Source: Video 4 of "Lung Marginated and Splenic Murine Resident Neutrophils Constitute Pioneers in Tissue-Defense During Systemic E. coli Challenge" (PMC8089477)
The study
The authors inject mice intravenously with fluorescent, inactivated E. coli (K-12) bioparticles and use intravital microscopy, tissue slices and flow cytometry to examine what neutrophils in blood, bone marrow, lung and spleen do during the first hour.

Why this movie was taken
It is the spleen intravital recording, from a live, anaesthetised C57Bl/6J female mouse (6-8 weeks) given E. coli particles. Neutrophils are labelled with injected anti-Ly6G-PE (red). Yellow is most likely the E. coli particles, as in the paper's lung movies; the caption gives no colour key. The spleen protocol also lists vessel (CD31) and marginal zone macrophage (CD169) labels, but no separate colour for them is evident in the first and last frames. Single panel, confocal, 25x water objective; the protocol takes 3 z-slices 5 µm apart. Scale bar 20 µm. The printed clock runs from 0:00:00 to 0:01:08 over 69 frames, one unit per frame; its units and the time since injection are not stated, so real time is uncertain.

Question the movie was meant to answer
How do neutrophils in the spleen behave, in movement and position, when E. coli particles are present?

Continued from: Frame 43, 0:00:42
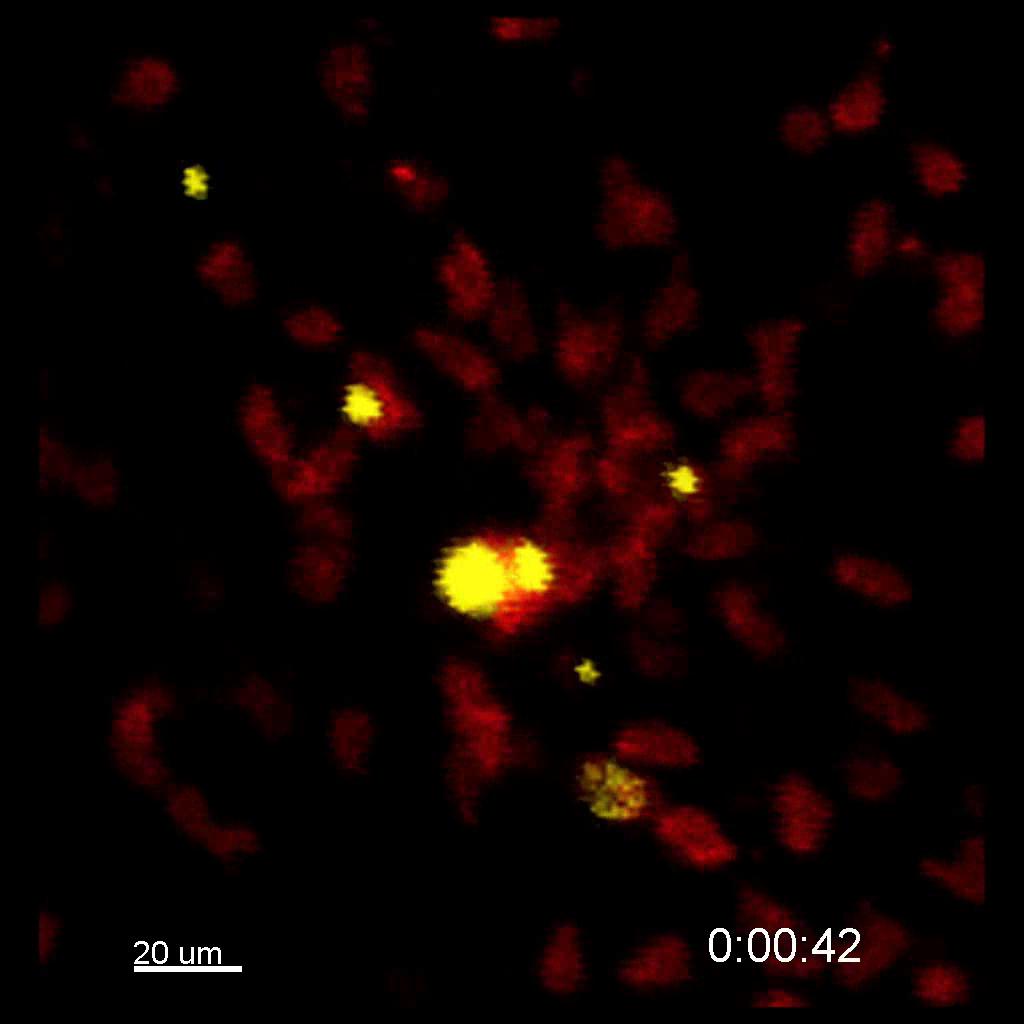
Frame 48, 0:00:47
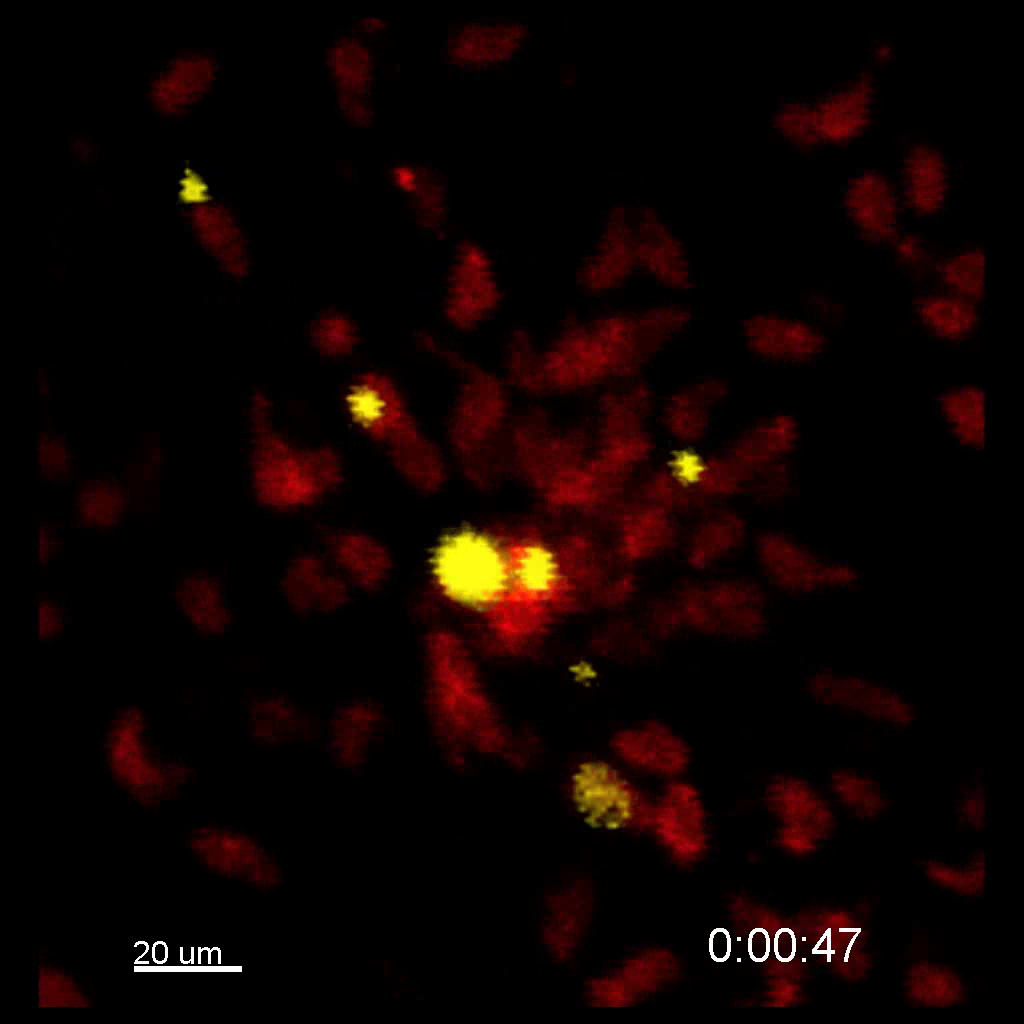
Neutrophils are building a swarm at the largest E. coli deposit. Between clock 0:00:42 and 0:00:47 the Ly6G-labelled area within 30 µm rises by about half, to roughly 1,300 µm² or some 18 single-cell areas, while distant tissue keeps the same cover. Most of this fills the space above and to the right, between this deposit and the right-hand small one. Recruits also come from other sides: the long neutrophil below advances about 5 µm while its rear shortens, a cell on the left moves closer, and the neutrophil at the upper-left deposit stretches toward the site with its other end still over its particles. This favours a local attractant over one shared track. In other tissues, clustered neutrophils release LTB4 that draws in more [PMC7372224], a likely relay here.

At the particles, the neck between the lobes dims to under half of full brightness under Ly6G signal, and a cell body builds up below it. The smaller lobe loses about a tenth of its area, so a neutrophil may be working at it, but turning could do the same and closure around it is not resolved.

At the lower large deposit, a neutrophil keeps a process against the particles. At the top left, another crawls the opposite way and touches a small deposit, so not every cell follows the main site.

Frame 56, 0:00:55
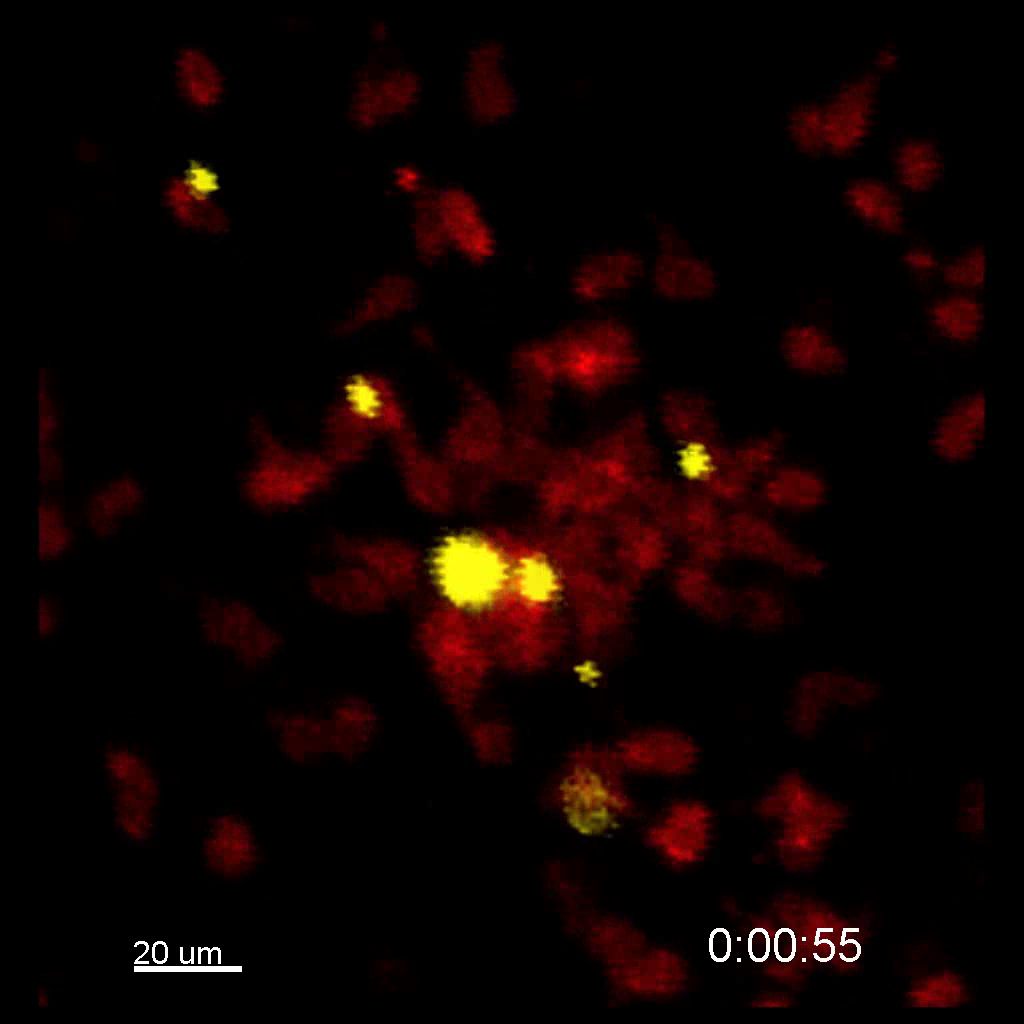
The neutrophil swarm at the largest E. coli deposit fills in on its remaining sides, and its growth then levels off by about clock 0:00:54 at roughly 1,550 µm² of Ly6G-labelled area within 30 µm. The long neutrophil below reaches the larger lobe by about 0:00:54, broadening against it while a narrow rear trails. One of the left-hand cells stretches across to that lobe from about 0:00:48, so its previously bare side now has neighbours. Above, the cell from the upper-left deposit extends into the cluster while Ly6G signal still links back to its particles. Arrival from such different directions favours a local attractant, probably relayed by LTB4, over a single tissue track. Labelled area across the whole field is now about twice that at the start, without matching losses elsewhere, so many recruits probably came from blood or neighbouring depths.

Uptake of the smaller lobe is not advancing: it keeps roughly 7 by 9 µm, and its neck to the larger lobe persists. It shifts about 2 µm downward while the larger one stays put, so the cells may be tugging or rotating it.

At the lower large deposit, Ly6G signal spreads over the particles themselves, so a neutrophil now lies over or around them. At the top left, the neutrophil shortens beneath its small deposit and stays.

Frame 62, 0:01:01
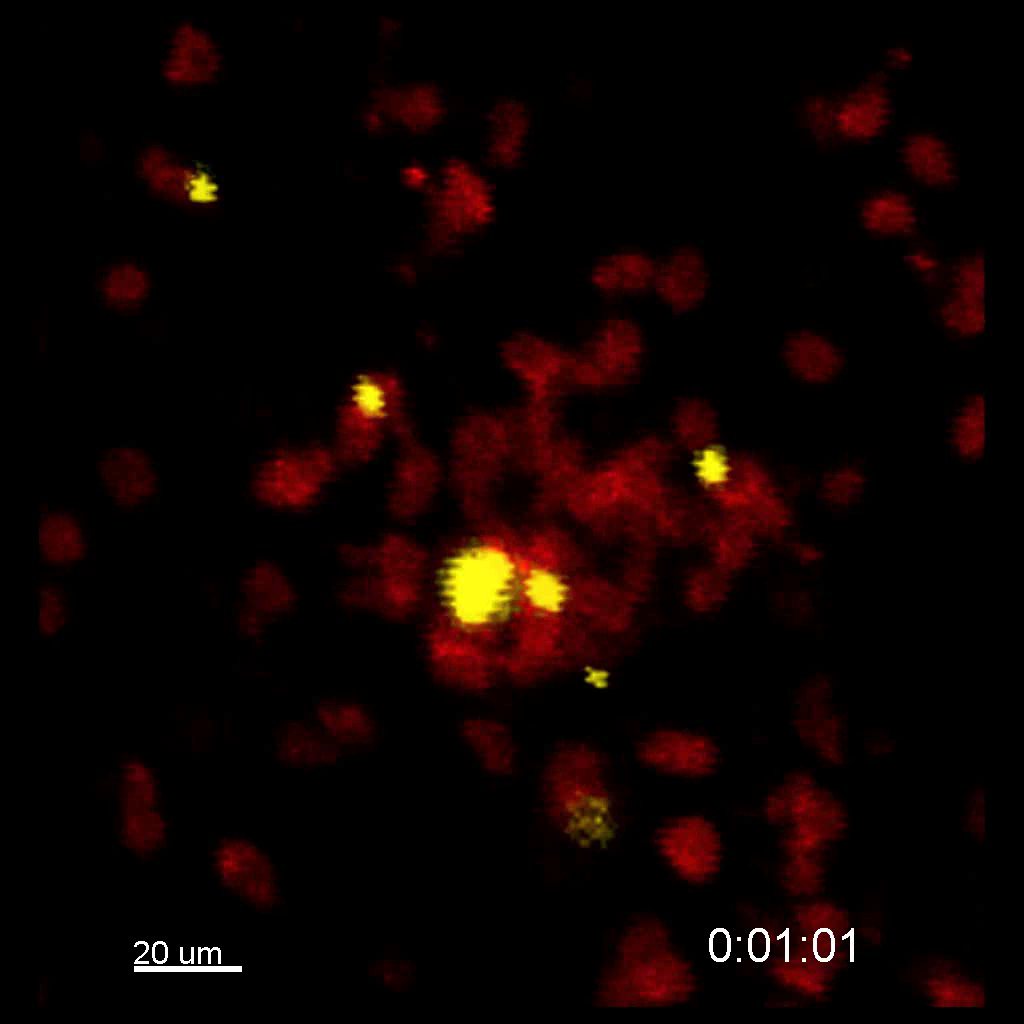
The neutrophil swarm at the largest E. coli deposit is consolidating as recruits pull in their rears; its labelled area no longer grows. Below the larger lobe, the long neutrophil contracts into a compact body, but a rounded Ly6G patch stays where its tail ended, so that "rear" may have been partly a second cell. The cell reaching in from the upper-left deposit separates by clock 0:01:01, while Ly6G signal remains beside those particles; two cells probably formed that link.

Supply continues from above: one of two adjoining neutrophils sends a process roughly 10 µm down to the swarm between 0:01:00 and 0:01:01. Neutrophils on the right also gather against the right-hand small deposit. Relayed chemoattractant could explain both. The swarm encloses dark spaces, perhaps occupied by unlabelled cells or stroma.

The E. coli lobes now come apart in this plane: the neck fades from about 0:00:59, leaving a dim gap of 2–3 µm, and the smaller lobe loses about a fifth of its area as Ly6G brightens beside it. Partial uptake or removal would fit, but the lobe centres stay about 12 µm apart, so turning of the lobes is as likely. At the lower large deposit, a whole neutrophil body emerges over the fading particles. At the top left, the neutrophil slides from beneath its deposit to the far flank, so its pause was temporary.

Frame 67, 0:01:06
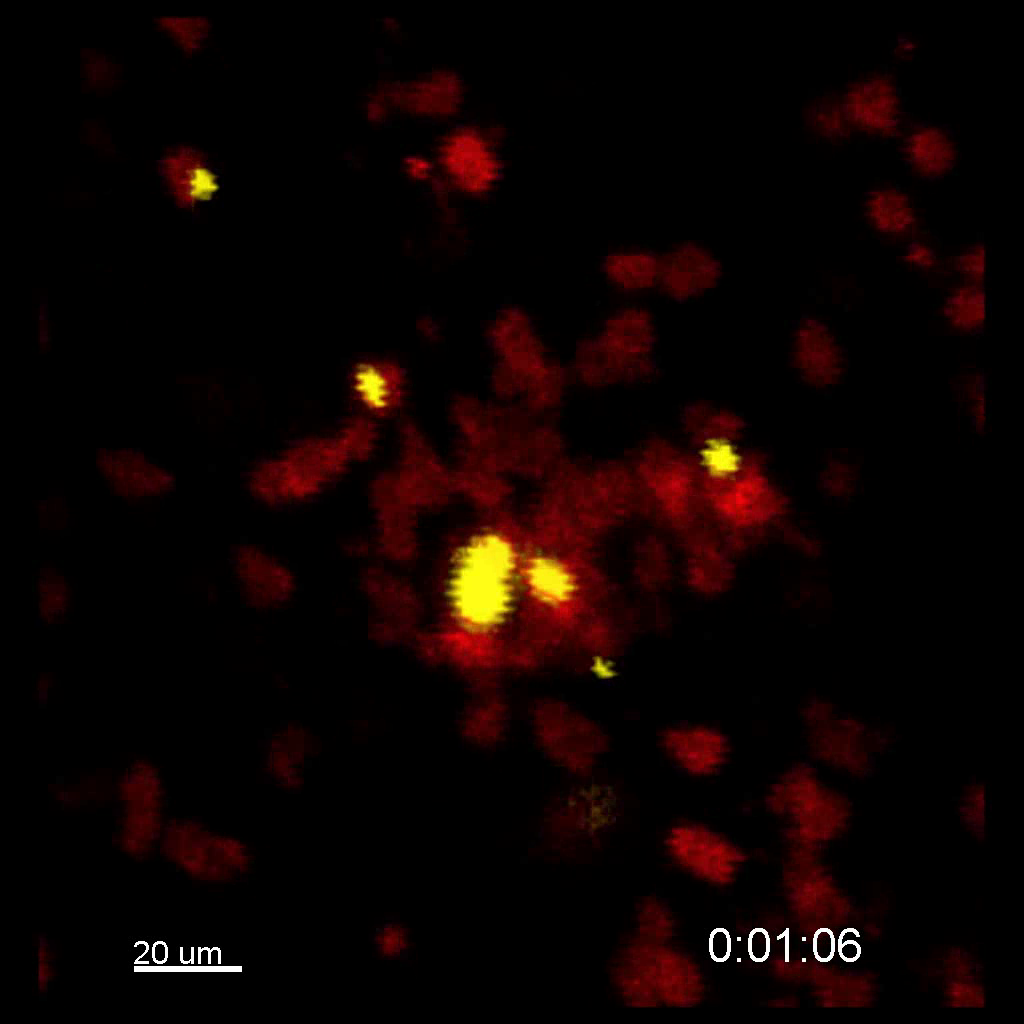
The neutrophil swarm has stopped growing in area and is rearranging around the largest E. coli deposit. Beneath the larger lobe, separate cell bodies flatten and merge into a continuous Ly6G band by about clock 0:01:04, as if adherent cells are spreading under it. Over the same interval the lobe becomes narrower and taller, from about 12 by 14 to 11 by 17 µm, so the cells may be squeezing or turning it. The smaller lobe regains a little area and Ly6G thins between the lobes, so its earlier shrinkage was probably a change of orientation or depth; uptake is still unproven.

Below, the neutrophil lying over the lower large deposit moves about 8 µm toward the swarm and leaves those now-faint particles behind. The swarm's attractant may outweigh that contact. The particles' fading is local, since the small deposit nearby keeps its brightness, so their host probably sank out of the slices or the neutrophil took some away.

Smaller deposits keep their own cells: Ly6G brightens below the right-hand one. At the top left a round neutrophil crawls up from about 20 µm away, lies beneath the particles at 0:01:03 and merges with the cell already there, so that the signal briefly flanks the particles on both sides.

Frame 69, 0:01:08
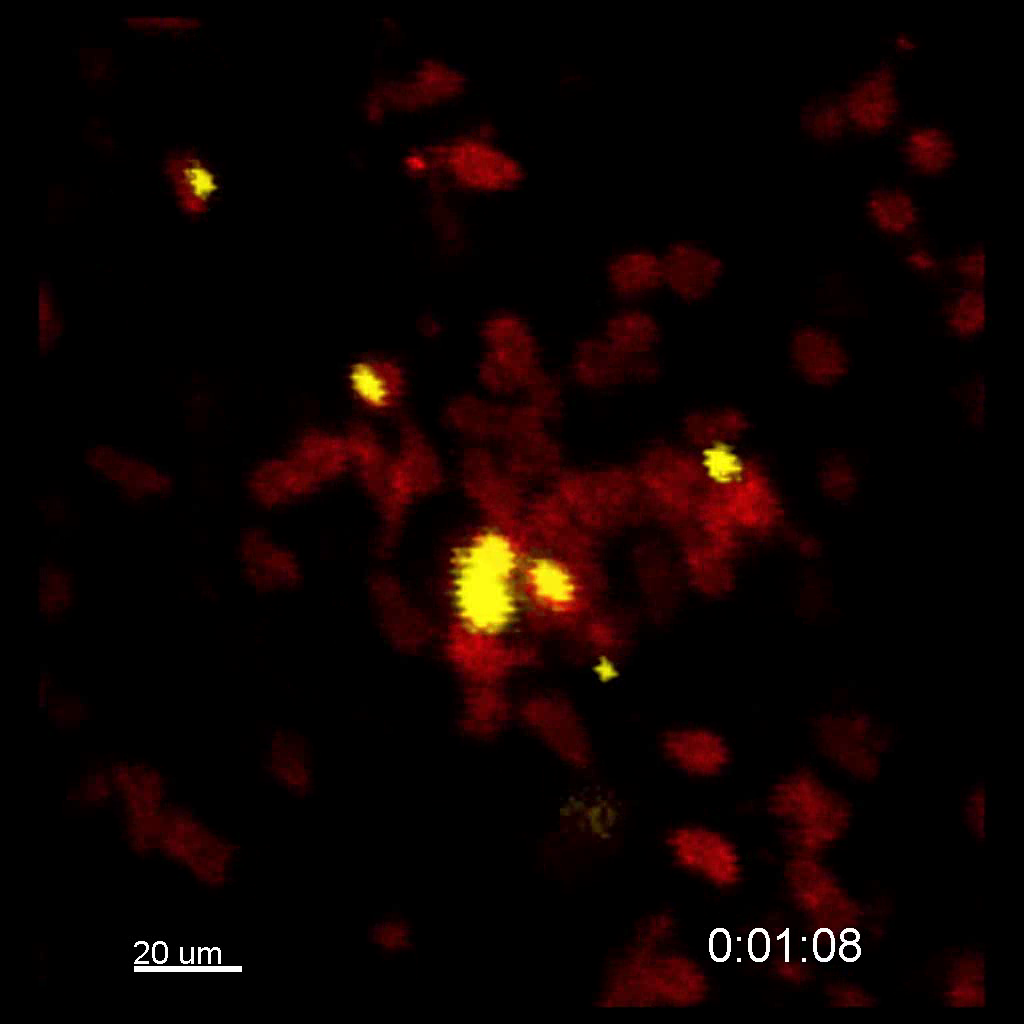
The neutrophil swarm is still reorganising around the largest E. coli deposit rather than sealing it in. Beneath the larger lobe, the wide Ly6G band gathers into a compact mass and by clock 0:01:08 joins the rounded patch below, forming a column about 17 µm long, so the continuous band was short-lived. The patch may belong to a neutrophil advancing into the swarm, though one cell and two touching cells look alike. The neutrophil that left the lower large deposit elongates with one end toward the swarm, perhaps another recruit.

On the left, two neutrophils link into a bridge, but that side of the larger lobe stays bare. Neither lobe shrinks, and Ly6G thins beneath the smaller one, so uptake remains unproven.

Across the movie, neutrophils crawl individually, then accumulate at one large, nearly stationary deposit, first from above and the right and later from the other sides. Ly6G-labelled area within 30 µm of it rises more than fourfold while cover far away stays near a tenth. That favours local, probably relayed chemotaxis, with many distant cells uninvolved.

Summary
The spleen exposes blood-borne microbes to phagocytes, and neutrophils search its tissue by crawling, gripping and pulling in their rears. At clock 0:00:00 neutrophils are scattered, and several E. coli deposits are already present. A large deposit appears at 0:00:01, probably delivered by blood or entering the imaged depth, slides about 9 µm and then stays nearly fixed. Three neutrophils touch it by 0:00:10, and by 0:00:21 Ly6G signal caps it. Further neutrophils reach it and retract their tails between 0:00:24 and 0:00:38. The swarm then forms quickly: Ly6G-labelled area within 30 µm rises from about 600 µm² at 0:00:39 to 1,550 µm² at 0:00:54, roughly 20 single-cell areas, and levels off, still rearranging at 0:01:08. It fills first above and to the right, later from the other sides. Labelled area in the whole field also doubles, so many recruits probably entered from blood or other depths. This suggests local chemotaxis, probably relayed by signals such as LTB4, known from other swarms [PMC7372224] but not measured here. The deposit becomes two lobes, whose connecting neck persists until about 0:00:59. Other neutrophils keep roaming, pause at smaller deposits or pass them by. Neither lobe is seen to be fully engulfed. Clock units are not stated; read as seconds, recruits would travel over 100 µm per minute, faster than neutrophils crawl, so each unit is probably several seconds or more.

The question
The movie answers this partly. Splenic neutrophils are motile, and their position changes from scattered (0:00:00) to a local accumulation around the largest E. coli deposit (0:00:55 and 0:01:08). The intermediate steps are early contact at 0:00:21 and spreading over the particles with new arrivals by 0:00:38. The response is selective: distant cover stays near a tenth throughout. At the lower large deposit one neutrophil overlies the particles around 0:00:52 to 0:01:01 and then leaves toward the swarm, without a lasting cluster. Convergence is well supported, but uptake is not, because overlap in a few optical slices cannot separate contact from engulfment. There is no particle-free control. Crawling alone needs no bacteria, since red-pulp neutrophils also patrol in uninfected mice [PMC3063765]; one field cannot show that E. coli causes the swarming.

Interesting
1. The largest deposit doubles in visible area, from about 90 µm² at 0:00:06 to 205 µm² at 0:00:42, then stays level, while the upper-left deposit does not grow. Inactivated bacteria cannot multiply, so particles may be added by blood or carrier cells, or the mass may turn or rise into the slices. I am confident of the area change, not the cause. Deeper, faster z-stacks with a macrophage label would test it.

2. A small Ly6G-positive spot is visible by 0:00:09 to 0:00:13, before the teardrop-shaped neutrophil stretches a tail from it. It remains after the tail is lost at 0:00:39, and a neutrophil is touching or close beside it at 0:00:55 and 0:01:08. Because it precedes the tail, it is not simply a shed tail tip; it could be an adhesion site, a cell fragment or part of another cell. Confidence is moderate; a membrane reporter and cell-death dye would help.

3. Two large deposits draw different responses. Opsonin coating, an unlabelled macrophage host or depth could explain this; the lower one is dim and fades after 0:00:55 although a small deposit beside it does not. The difference is clear, its cause is not. Complement staining, CD169 labelling and LTB4-receptor blockade across many deposits would separate these ideas.

